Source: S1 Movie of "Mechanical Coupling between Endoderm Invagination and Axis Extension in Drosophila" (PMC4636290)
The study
The authors film gastrulating Drosophila embryos, track cells and measure how their apical shapes change during germband extension (GBE), comparing wild type with mutants to ask which forces act on the tissue.

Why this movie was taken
It is the example wild-type movie (wtCL051010) of the posterior view, the ventral surface near the tail end, whose posterior-most visible edge is the position landmark. The ventral furrow, through which mesoderm invaginates, bisects the view. Left: projected spinning-disc confocal stack; ubi-DE-cad-GFP (E-cadherin) marks cell junctions. Right: outlines of tracked cells (grey) from the same embryo, with mesoderm and mesectoderm cells excluded. Each analysed cell carries a coloured mark for its rate of length change along the anteroposterior (AP) axis, blue to red, 0 to 0.06 proportion per minute, calculated over a 2 min window. Frames are 30 s apart, covering 0 to 30 min of GBE, at about 20.5 °C. A frame number is printed bottom left; there is no scale bar.

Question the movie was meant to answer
Do posterior germband cells change length along the AP axis during extension, and if so when and where?

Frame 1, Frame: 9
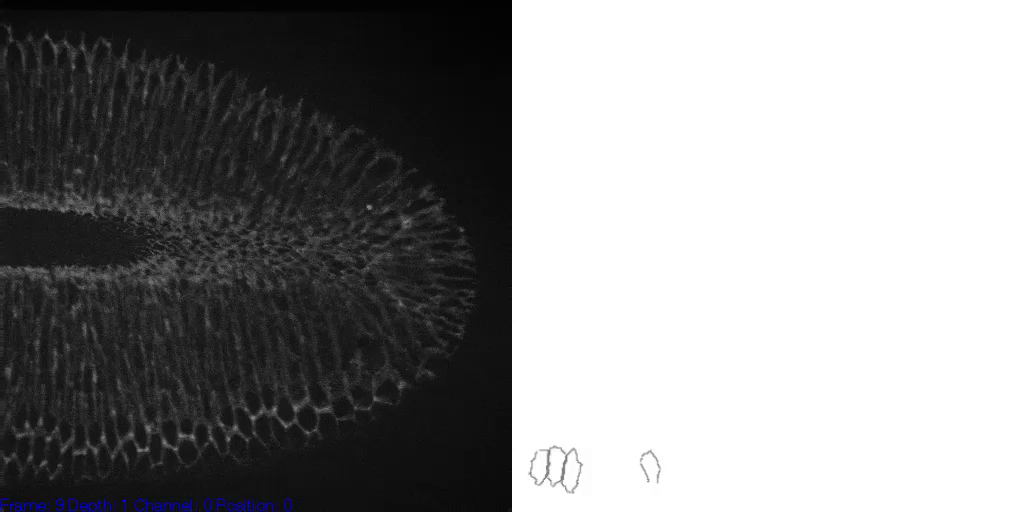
The germband is the epithelium that becomes the fly's trunk, and here we see it from the ventral side at the tail end. E-cadherin-GFP marks the adherens junctions that join its cells and transmit tension between them. From earlier work, the mesoderm folds inward along the ventral midline, and the ectoderm then narrows dorsoventrally and lengthens along AP. Planar-polarised myosin II drives part of this by shrinking junctions between AP neighbours so that cells intercalate. Cells may also lengthen along AP if something pulls on them; the invaginating posterior midgut, just beyond this tissue, is an obvious candidate. The experiment asks whether, when and where that lengthening occurs.

At present the tissue is probably still finishing mesoderm invagination. A wide dark gap lies along the midline, most likely the ventral furrow, and closes posteriorly into a crowd of small profiles. Flanking cells appear as long streaks pointing toward it, consistent with dorsoventral stretch by the internalising mesoderm, although columnar cells cut obliquely through their lateral membranes would look similar. Clear polygonal apices appear mainly at the lateral margins. Accordingly, only about four cells there are outlined, none carrying a rate mark, so AP lengthening is not yet measured.

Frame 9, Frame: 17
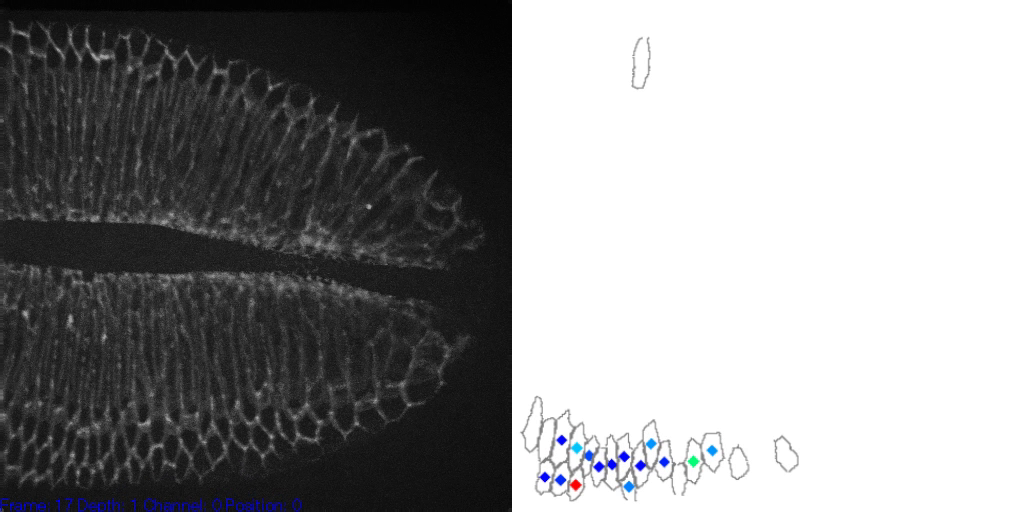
The posterior mesoderm appears to leave the surface here, completing the ventral furrow toward the tail. For most of these 4 min the dark gap edges backward only slowly into the crowd of small profiles, probably constricting mesodermal apices. In the last 30 s it runs through to the posterior edge and those profiles disappear. A rapid inward collapse of the mesoderm could do this, although cells dropping below the projected layer would exaggerate the speed.

More polygonal lateral apices are now resolved, probably because internalising mesoderm draws ectoderm ventrally, and tracked outlines rise from four to about twenty. The flanking streaks are many apical widths long, so obliquely viewed lateral membranes now seem likelier than extreme stretch.

Most marked cells sit near the bottom of the AP-lengthening scale. The few high rates are scattered, and one cell's falls within minutes, so these cells, nearly all on one flank, show no coordinated AP stretch yet.

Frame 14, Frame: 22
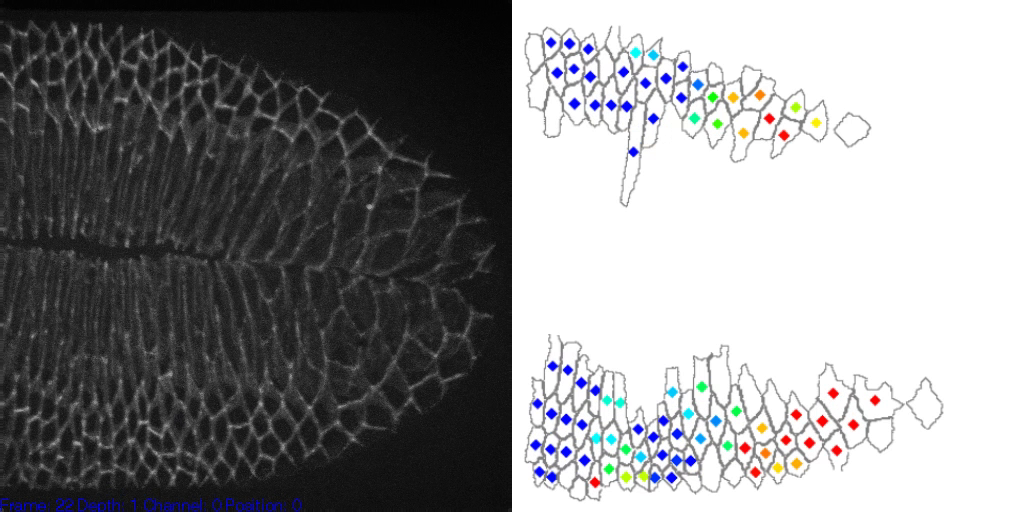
The most posterior ectoderm now lengthens along AP as a coordinated group, the first such stretch in this movie. Over 2.5 min, high rates appear in two cells at the tail end of one flank, spread to a cluster, then reach the other flank. By now both flanks show a gradient: posterior cells are at or near the top of the scale (about 6% per min), while most anterior cells remain near zero. The posterior cells also begin to drift tailward, by about an eighth of a cell length in the last 30 s, while anterior cells stay in place along AP. This argues for a pull from the posterior, probably by the invaginating posterior midgut, which is out of view. Apices flattening or turning into view at the curved tail could inflate the rates, and the larger posterior apices may partly reflect general expansion.

Meanwhile, the ectodermal flanks meet at the midline, sealing the furrow from the tail forward into a thin seam, with a narrow gap left anteriorly. Polygonal apices replace streaks from the margins and tail inward, so many more cells can be tracked, though some newly high readings come from cells not measurable earlier.

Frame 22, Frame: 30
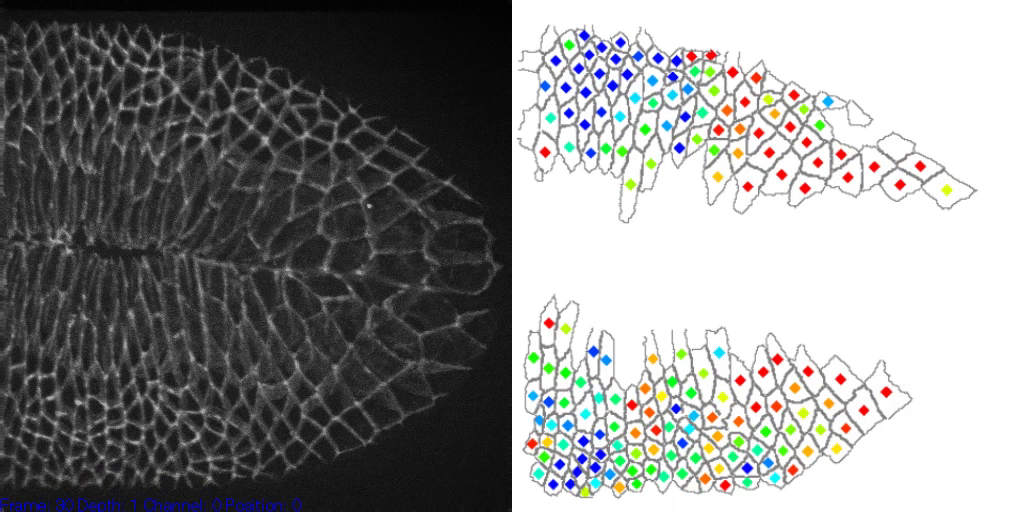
The posterior ectoderm keeps stretching along AP, the stretch reaches further up the trunk, and the germband starts to flow toward the tail. Posterior cells move back by nearly two cell lengths over these 4 min, speeding up throughout, while the most anterior cells in view barely advance. The posterior tissue extends at about 7% per min and its tracked cells lengthen at 5 to 6% per min, so cell lengthening supplies most of the extension there.

The two flanks do not stretch together. One shows a mid-length patch of high rates that soon falls to intermediate values. On the other, rates stay graded until the last 1.5 min or so, when most posterior cells reach the top of the scale while anterior cells stay mostly near zero. A posterior pull, probably from midgut invagination, would be transmitted through adherens junctions and weaken with distance. The unevenness suggests local differences in resistance or intercalation, though tracking noise and apices still flattening into view could contribute. Posterior apices also enlarge, so some of this lengthening is area growth.

The furrow now seals anteriorly as well: only a short slit remains, and E-cadherin is bright where the flanks meet anterior to it. Streaks shorten as polygonal apices spread toward the midline, consistent with dorsoventral stretch relaxing.

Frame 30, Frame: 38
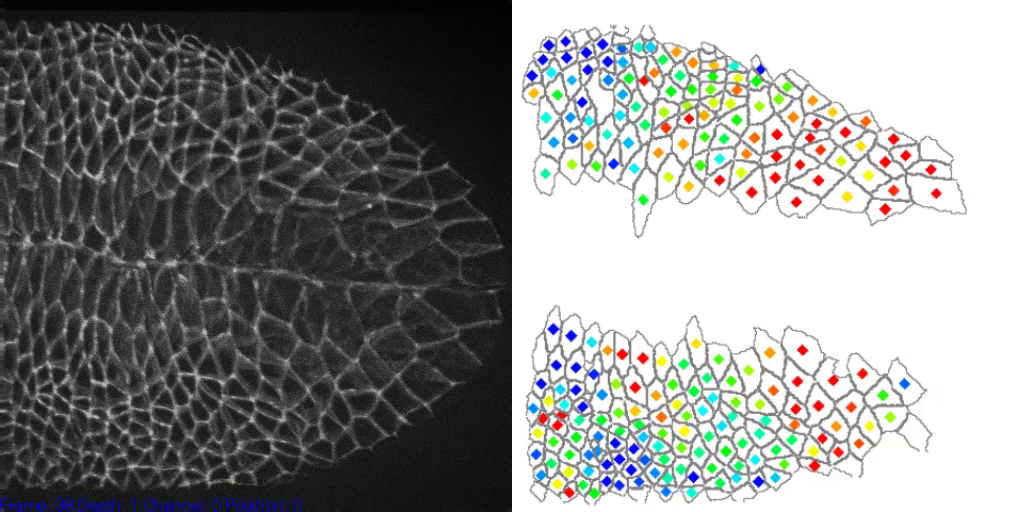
The posterior stretch and the tailward flow peak together during these 4 min, and the stretch then starts to ease. By about 2 to 3 min in, nearly all posterior cells on both flanks sit at the top of the AP-lengthening scale, and intermediate rates briefly reach cells further anterior. Posterior cells travel about two and a half cell lengths toward the tail, fastest at about 3 min. The flanks therefore come close to moving together, which favours a shared posterior pull, probably from the invaginating midgut, over purely local causes. Posterior tissue extends at almost 9% per min while its cells lengthen at about 6.5%, so lengthening still leads, but rearrangement probably adds the rest. Anterior cells then fall back toward zero. The mid-length cells on one flank slow first, leaving high rates concentrated posteriorly, with even a few tail-end cells now low. The pull may be weakening, or intercalation may be relieving it.

The same posterior cells end roughly a quarter longer along AP but only about 15% larger, with little change in dorsoventral width, so the rates reflect real shape change as well as area growth. Large cells beside the midline at the tail also look elongated, but they are probably mesectoderm and lie outside the tracked set.

The last slit closes within about 1.5 min, leaving an E-cadherin-lined midline seam where the flanks meet. More anteriorly, the streaks beside it keep giving way to broader apices, as dorsoventral stretch relaxes.

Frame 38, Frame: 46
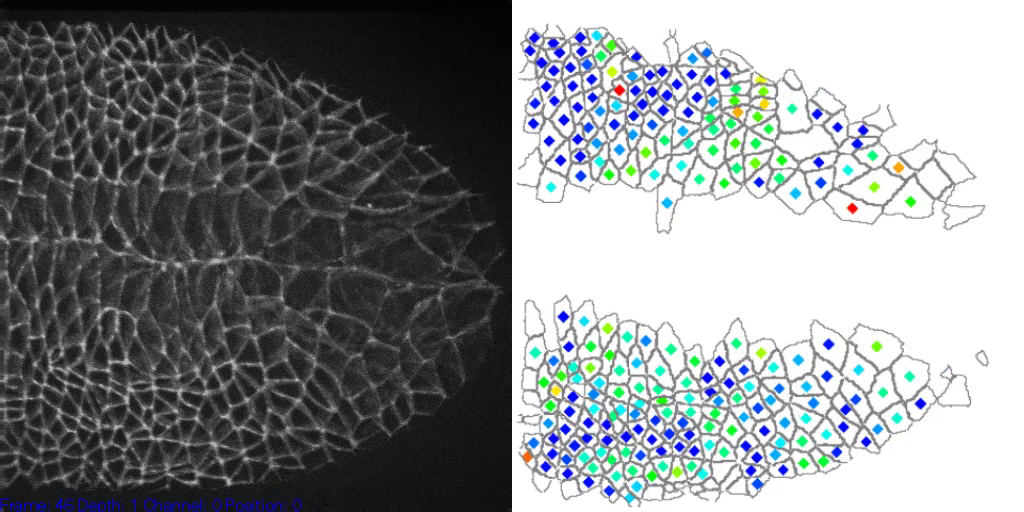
The posterior stretch now dies away, confirming that the easing seen earlier was the start of a tissue-wide decline. The tail-end cells slow first: on one flank they sit near zero within about 1.5 min, while on the other they first dip at 2 min, waver, and settle near zero only by about 3.5 min. Cells just anterior keep lengthening for longer. Rates then fall through the posterior and mid-trunk, one flank ahead of the other, leaving mostly zero to intermediate values and a few isolated high cells. Midgut pulling has probably weakened, though cells curving out of view could lower the tail-end readings.

Posterior apices stay large, and the same posterior cells are still slightly longer at the end than at the start, so they have mainly stopped lengthening rather than recoiled. The tailward flow slows but does not stop. Over these 4 min the tissue extends at about 4% per min while its cells lengthen at only about 1.5%, so rearrangement, probably by intercalation, now supplies most of the extension.

Along the seam, E-cadherin is brighter further posteriorly, partly because the flow carries bright junctions back with the tissue. A regular row of broad cells lines it, probably mesectoderm, which is excluded from tracking.

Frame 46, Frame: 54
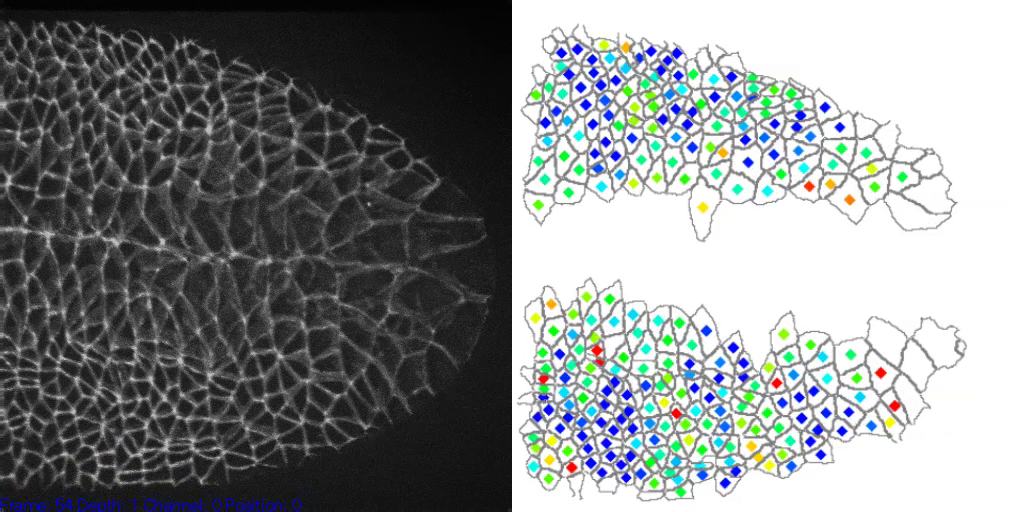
The germband keeps extending and moving toward the tail although coordinated AP stretch has largely gone. Over these 4 min, ectodermal cells drift posteriorly by roughly one to two cell lengths, anterior cells less than posterior ones, while the visible tail edge does not advance and tail-end cells drop out of tracking. Tissue is therefore probably flowing around the posterior pole. Because posterior cells outpace anterior ones, this is extension rather than whole-tissue sliding: the tissue lengthens at about 3% per min but its cells at only about 1%. It also narrows dorsoventrally by 2 to 3% per min with almost no narrowing of its cells. Intercalation is therefore the likely main driver, though neighbour exchange is not scored here.

Rates reach their lowest about 2 to 2.5 min in, when most cells on both flanks sit near zero. In the last minute or so, intermediate and some high values return in scattered patches on both flanks, including the anterior part of one. The flow speeds up again at the same time, so tracking error alone is unlikely to explain this rise. It does not rebuild the posterior-to-anterior gradient, so a renewed midgut pull like the first is not indicated; its cause is unclear. Isolated high readings at the tail are unreliable, because cells there are curving out of view.

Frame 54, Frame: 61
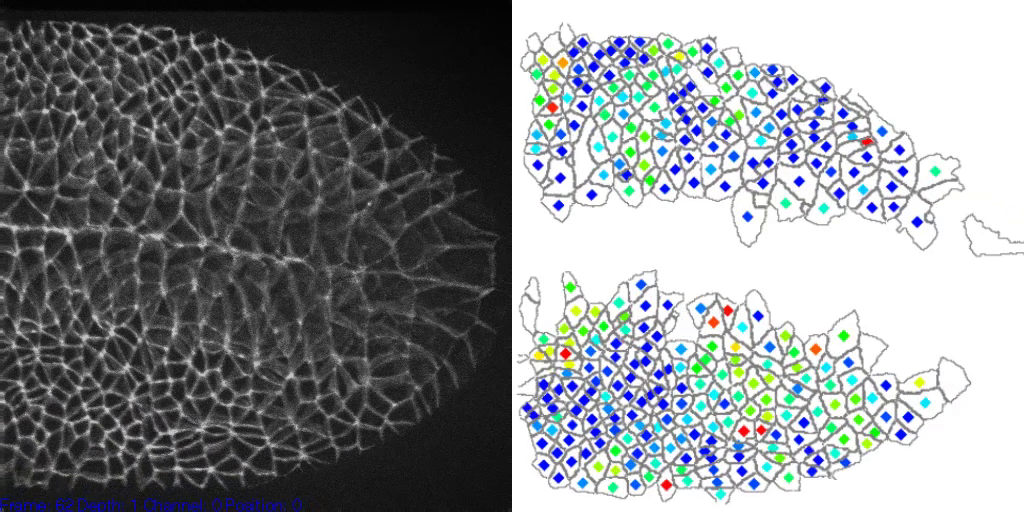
The germband still flows toward the tail, with a brief rise in AP lengthening on both flanks followed by bursts that they do not share. Within the first 30 s to 1 min, rates reach intermediate values over much of both flanks, with a mid-length patch on one and a posterior patch beside the midline on the other at the top of the scale. The flow is also near its fastest for this interval. The first patch soon fades. The second spreads among posterior cells for about 1.5 min, then nearly all of them drop to zero. In the last 2 min or so, the first flank's posterior half lengthens at intermediate rates while its anterior half stays near zero, a weak, one-sided gradient.

Both flanks nevertheless extend at similar rates, about 3 to 4% per min overall and between 3 and 4% posteriorly, so a one-sided pull is unlikely. Cell lengthening and local rearrangement may simply trade off, or tracking noise may enlarge the difference.

Ectodermal cells again move posteriorly by one to two cell lengths while the tail edge stays put, carrying the bright E-cadherin seam further back. Cells lengthen at well under half the tissue's rate, so intercalation probably drives most of the extension, though it is unscored here.

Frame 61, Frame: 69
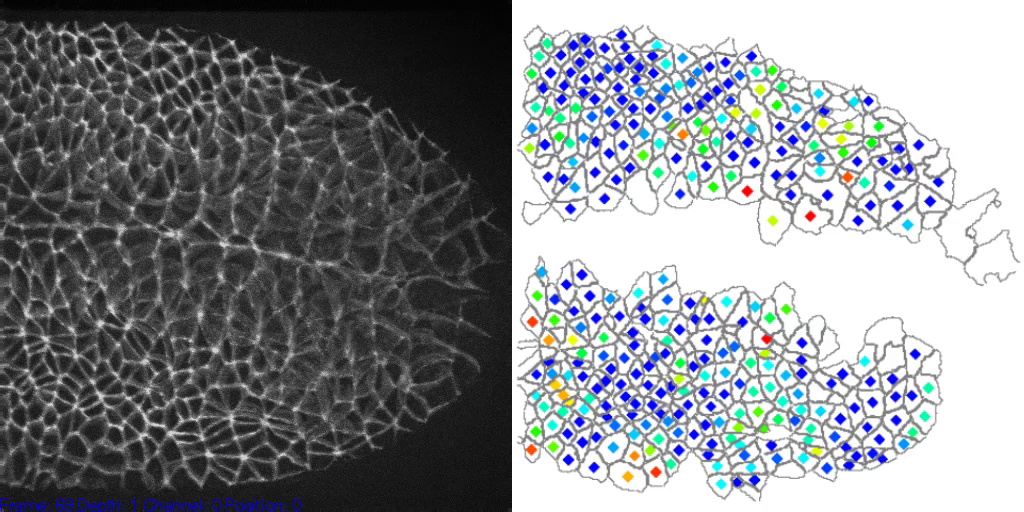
The posterior ectoderm stretches along AP again, but the two flanks take turns. The flank that was lengthening posteriorly slows within about 1 to 1.5 min, and its high rates shift to a brief anterior, lateral patch. Meanwhile the opposite flank, almost still at first, starts with a few fast cells near its tail. Within 2 min or so high rates spread through its posterior third, briefly including tail-end cells, then largely drop back by the end, while its anterior cells stay near zero.

This patch is broad and lasts minutes, so pure tracking noise is less likely. The two flanks still extend at about the same rate, 2 to 3% per min, which argues against a one-sided pull or twist and against renewed symmetric midgut pulling. A local trade-off between cell lengthening and rearrangement fits better, though uneven curvature at the pole could contribute.

The tailward flow slows: posterior cells move about one and a half cell lengths and anterior cells less than one. Extension thus continues beyond the main, bilateral stretch, probably mostly through intercalation, since cells lengthen at about half the tissue's rate or less. The E-cadherin seam, carried back with the tissue, fades anteriorly relative to the junctions beside it, so its brightness is not permanent.

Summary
The germband ectoderm lengthens the trunk through cell intercalation (known from earlier work) and through AP lengthening of the cells themselves, measured here. Adherens junctions containing E-cadherin carry tension between cells.

- 0-4 min: The mesoderm leaves the surface, and the ventral furrow reaches the tail.
- 4-6.5 min: The most posterior ectoderm begins lengthening along AP, first on one flank and then on both, and starts to drift tailward, while most anterior cells stay near zero.
- 6.5-14.5 min: The stretch spreads anteriorly and peaks at about 13 min, with most posterior cells at the top of the scale. Tailward flow speeds up and peaks with it. The furrow seals by about 12 min, and ectodermal apices broaden toward the midline.
- 14.5-18.5 min: The stretch declines from the tail end and the flow slows. Rates are lowest at about 19.5-21 min.
- 18.5-30 min: Cells still flow tailward, roughly one to two cell lengths every 4 min until they slow near the end. A weak rise on both flanks at about 23 min coincides with faster flow, and later bursts of lengthening are patchy and mostly one-sided.

Comparing how fast tracked cells move apart with how fast each one lengthens separates the two modes. In the posterior half, cell lengthening accounts for about three-quarters of the extension between 6.5 and 14.5 min. From about 16 min, across the tracked tissue, it accounts for only about a third (roughly 1 of 3% per min). The rest is probably intercalation, which is inferred from the difference and not scored directly. Earlier work likewise assigns about one-third of early extension to cell elongation, driven by the endoderm's pull, and two-thirds to intercalation (PMC11081494).

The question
Yes: posterior germband cells lengthen along AP, transiently and in a gradient that is strongest near the tail. The movie answers "when and where" clearly for this embryo. The gradient is present on both flanks at Frame 22 (6.5 min), peaks around Frames 35-36 and is still strong posteriorly at Frame 38 (14.5 min). It has largely gone by Frame 46 (18.5 min), and most cells are near zero at Frame 69.

It answers less well how much they lengthen: the scale saturates and hides shortening, few cells are tracked before about 5 min, and curvature at the pole distorts the tail-end cells. The outlines help: posterior cells that can be followed become about a quarter longer between Frames 30 and 36, with some area growth.

The cause cannot be read from this movie, because the midgut is out of view. The companion examples support a posterior pull. The twist embryo, without a ventral furrow, still develops the gradient, as does the Krüppel embryo. In the Krüppel; torso-like example, which should lack the terminal signal upstream of midgut invagination (PMC7054018), posterior rates peak at only about half the Krüppel level. Each is a single embryo.

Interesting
1. The flanks lengthen out of step, especially after 23 min, when bursts lasting minutes alternate between them. Both flanks extend at similar rates meanwhile, so a one-sided pull or twist is unlikely; cell lengthening and rearrangement may trade off locally. The twist and Krüppel examples show no comparable late posterior bursts, so this may be particular to this embryo. I am moderately sure of the pattern but unsure of its cause. Scoring neighbour exchanges in the same cells, in several curvature-corrected embryos, would test it.

2. Posterior cells do not recoil as lengthening stops around 18.5 min: those that can be followed stay as long or become slightly longer. Junctions or the cortex may remodel under load, making the stretch plastic. I am fairly sure there is no recoil, but less sure of plasticity, since cells may still be under tension. Laser cuts during and after the peak, with area tracking of the same cells, would separate these.

3. The midline seam, beside a row of probable mesectoderm, becomes E-cadherin-bright, and the flow carries its bright junctions back. Anteriorly it exceeds neighbouring junctions only slightly, around 24-25 min, then fades relative to them. This could be a temporarily reinforced line joining the two flanks. Confidence is low, because projection of deeper folded membrane could add signal. Myosin imaging, z-resolved E-cadherin measurements and seam ablation would test it.

